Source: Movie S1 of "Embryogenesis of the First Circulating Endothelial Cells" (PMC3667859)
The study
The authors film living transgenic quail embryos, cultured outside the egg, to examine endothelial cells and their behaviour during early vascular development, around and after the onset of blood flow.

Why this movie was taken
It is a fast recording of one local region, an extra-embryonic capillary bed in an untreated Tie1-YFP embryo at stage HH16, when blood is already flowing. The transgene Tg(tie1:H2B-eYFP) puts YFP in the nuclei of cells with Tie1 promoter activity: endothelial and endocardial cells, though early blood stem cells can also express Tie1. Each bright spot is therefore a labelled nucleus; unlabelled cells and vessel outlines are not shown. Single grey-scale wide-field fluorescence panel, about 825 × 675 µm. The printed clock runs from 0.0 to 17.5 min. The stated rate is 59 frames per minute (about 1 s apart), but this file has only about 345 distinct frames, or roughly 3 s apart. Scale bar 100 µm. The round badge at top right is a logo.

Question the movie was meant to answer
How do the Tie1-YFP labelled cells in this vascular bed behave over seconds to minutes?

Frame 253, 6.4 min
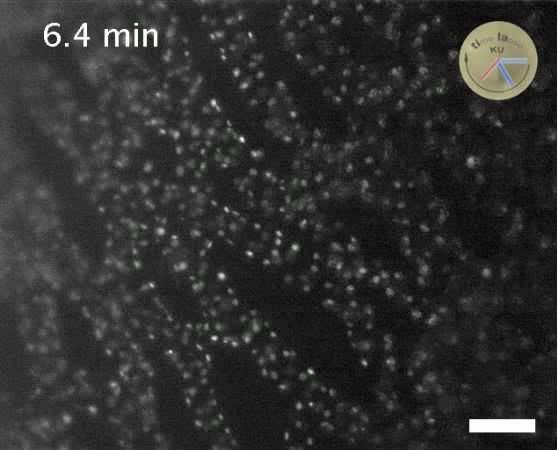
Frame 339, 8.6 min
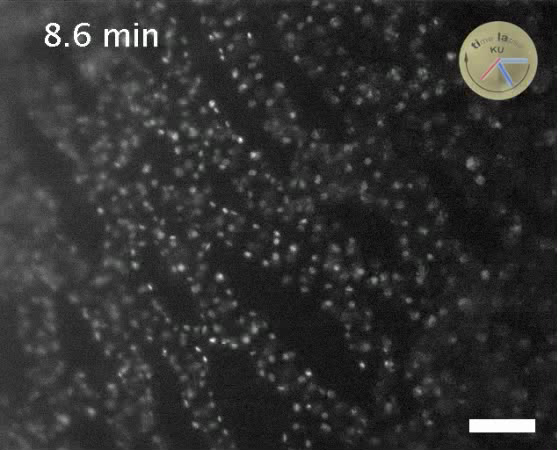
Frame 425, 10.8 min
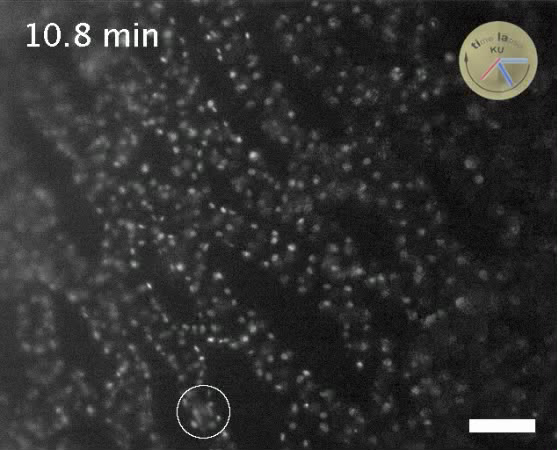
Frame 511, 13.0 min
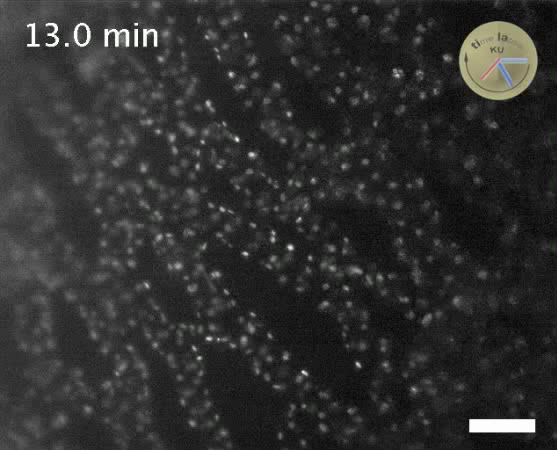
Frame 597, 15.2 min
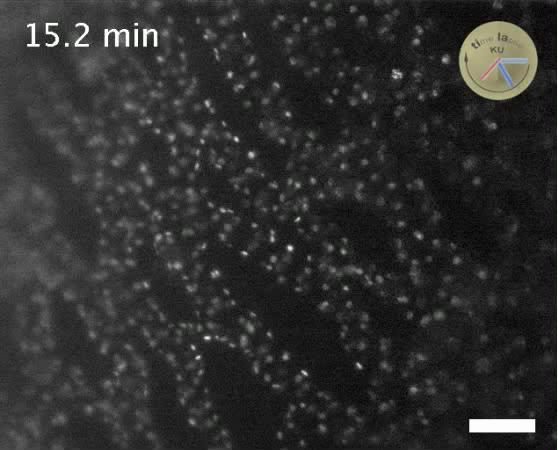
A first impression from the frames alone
Tie1-positive cells travel through the plexus as a loose multicellular aggregate. Seen: a hazy clump of nuclei about 40 µm across fills the branch at 10.8 min. It was absent one frame earlier. Similar circled haze appears about 260 µm away and then about 110 µm farther on in the next two frames, and is gone by 11.0 min. Wall nuclei nearby keep their place and sharpness. Inference: blood carries a group of labelled cells that stay together, which implies retained cell-cell adhesion. It could be a detached piece of endothelium or a cluster of Tie1-positive blood progenitors released from a blood island or haemogenic wall. The background predicts single circulating Tie1-positive cells but does not explain cohesive groups.

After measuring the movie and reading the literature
Clump of labelled vessel-type cells carried by blood
One clump of glowing vessel-lining-type cells, about 40 µm across, seems to sweep through a quail embryo's capillary network in three successive film frames; the authors circled it themselves and describe it in their paper.

What could not be tested comes first. This film cannot show whether the cells stick to one another, where they came from or what type they are, and at about 3 s per frame it cannot follow the object continuously. Those parts of the first reader's interpretation remain open.

The nuclei of vessel-lining cells in this young quail embryo glow with Tie1-YFP, and some labelled cells travel in the blood. In one event, three of three circled frames (425, 427, 429) contain a transient patch about 35-50 µm across with two or three peaks, absent from the same spots one frame earlier and later. Its light is 8-12 times that of the median transient spot, though only 1.5-2.1 times the 99th percentile; six of 3,569 other detections are brighter than its faintest frame. The steps are 253 and 104 µm. Surrounding nuclei stay in focus, and light is gained rather than smeared, which rejects a focus slip. Nuclei under the haze do lose contrast.

The best explanation is one group of several cells carried by blood (about 80%). No other three successive frames contain objects this bright, although the authors picked this event, so the statistic is post hoc. Independent cells would rarely coincide at these spots (0.4-2.6% per frame), but transients bunch there in other frames more than independence predicts. Peak pattern changes and total light varies by 31%. Crowding without adhesion, or more than one group, therefore stays possible.

A second bright uncircled object passes the same entry point at frame 625. By eye, S7 contains shifting multi-nuclear clumps and S3 has some hazy patches lasting one frame; S9 and S2 were inconclusive. None follows a clump over seconds.

None of this is new. The source paper says that small clumps occasionally "moved as a unit in the bloodstream" and cites precisely these frames, and the movie legend describes this cluster's journey. Its Fig. 3 names aggregates as a source of circulating cells, and Figs 1 and 2 show small clumps from collected blood, which may have formed after collection. Figs 6, 7 and S1 show other experiments. The nearest other paper opened, PMC3195083, reports a group of circulating endothelial cells in a fixed blood smear. What is left is a set of measurements on one event. The legend's claim of trapping is not confirmed here, because no two frames show the clump standing still.

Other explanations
Different groups or cells mistaken for one object: about 15%. For: long gaps, changing shape, unequal totals, bunching of transients. Against: such bright objects are rare (six of 3,569) and successive ones rarer.

Several cells crowding in the flow without adhesion: not excluded, and a sub-case of the best explanation; I cannot put the adhesion reading above about 50%. Chance coincidence at each spot is low, but bunching occurs there in other frames.

Defocus of wall nuclei: about 2%. Light is gained, with little negative residual, and surrounding nuclei stay sharp; the in-ring contrast loss is the only point for it and fits overlying haze.

Drawing or compression artefact: about 1%. The ring is drawn, but the light inside is structured and different in each frame.

Detached endothelium versus progenitor cluster: cannot tell from a nuclear label.

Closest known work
Nearest, opened: PMC3667859 (the source): same clump, same frames, same reading. Left over here are only size, brightness and chord measurements and the chance tests.

PMC3195083 (passages opened): a group of circulating endothelial cells in a blood smear of quail-chick yolk-sac chimeras; fixed material, no transit.

PMC2939056 (passages opened): same quail line, collective endothelial movement in walls; no blood-borne clump in the passages returned.

Not opened, abstract openings only: PMC3338791 and PMC7717972 (aortic blood-forming clusters and cells), PMC13197843 (tumour-cell clusters at capillary forks).

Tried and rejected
A check gave no output and was rerun as a check. Scale-bar detection in a check was wrong, so lengths were recomputed. The S9 scan found arrowheads. Defocus was tested and rejected. Chance crowding and runs were tested: low under independence, but transients bunch, so adhesion is not shown. The legend's trapping in bottlenecks is not confirmed: the clump is never at one place in two frames of this file; only the second step is shorter. Whether it is slower than free blood could not be tested, since no blood speed can be measured here and the frame spacing is uncertain.

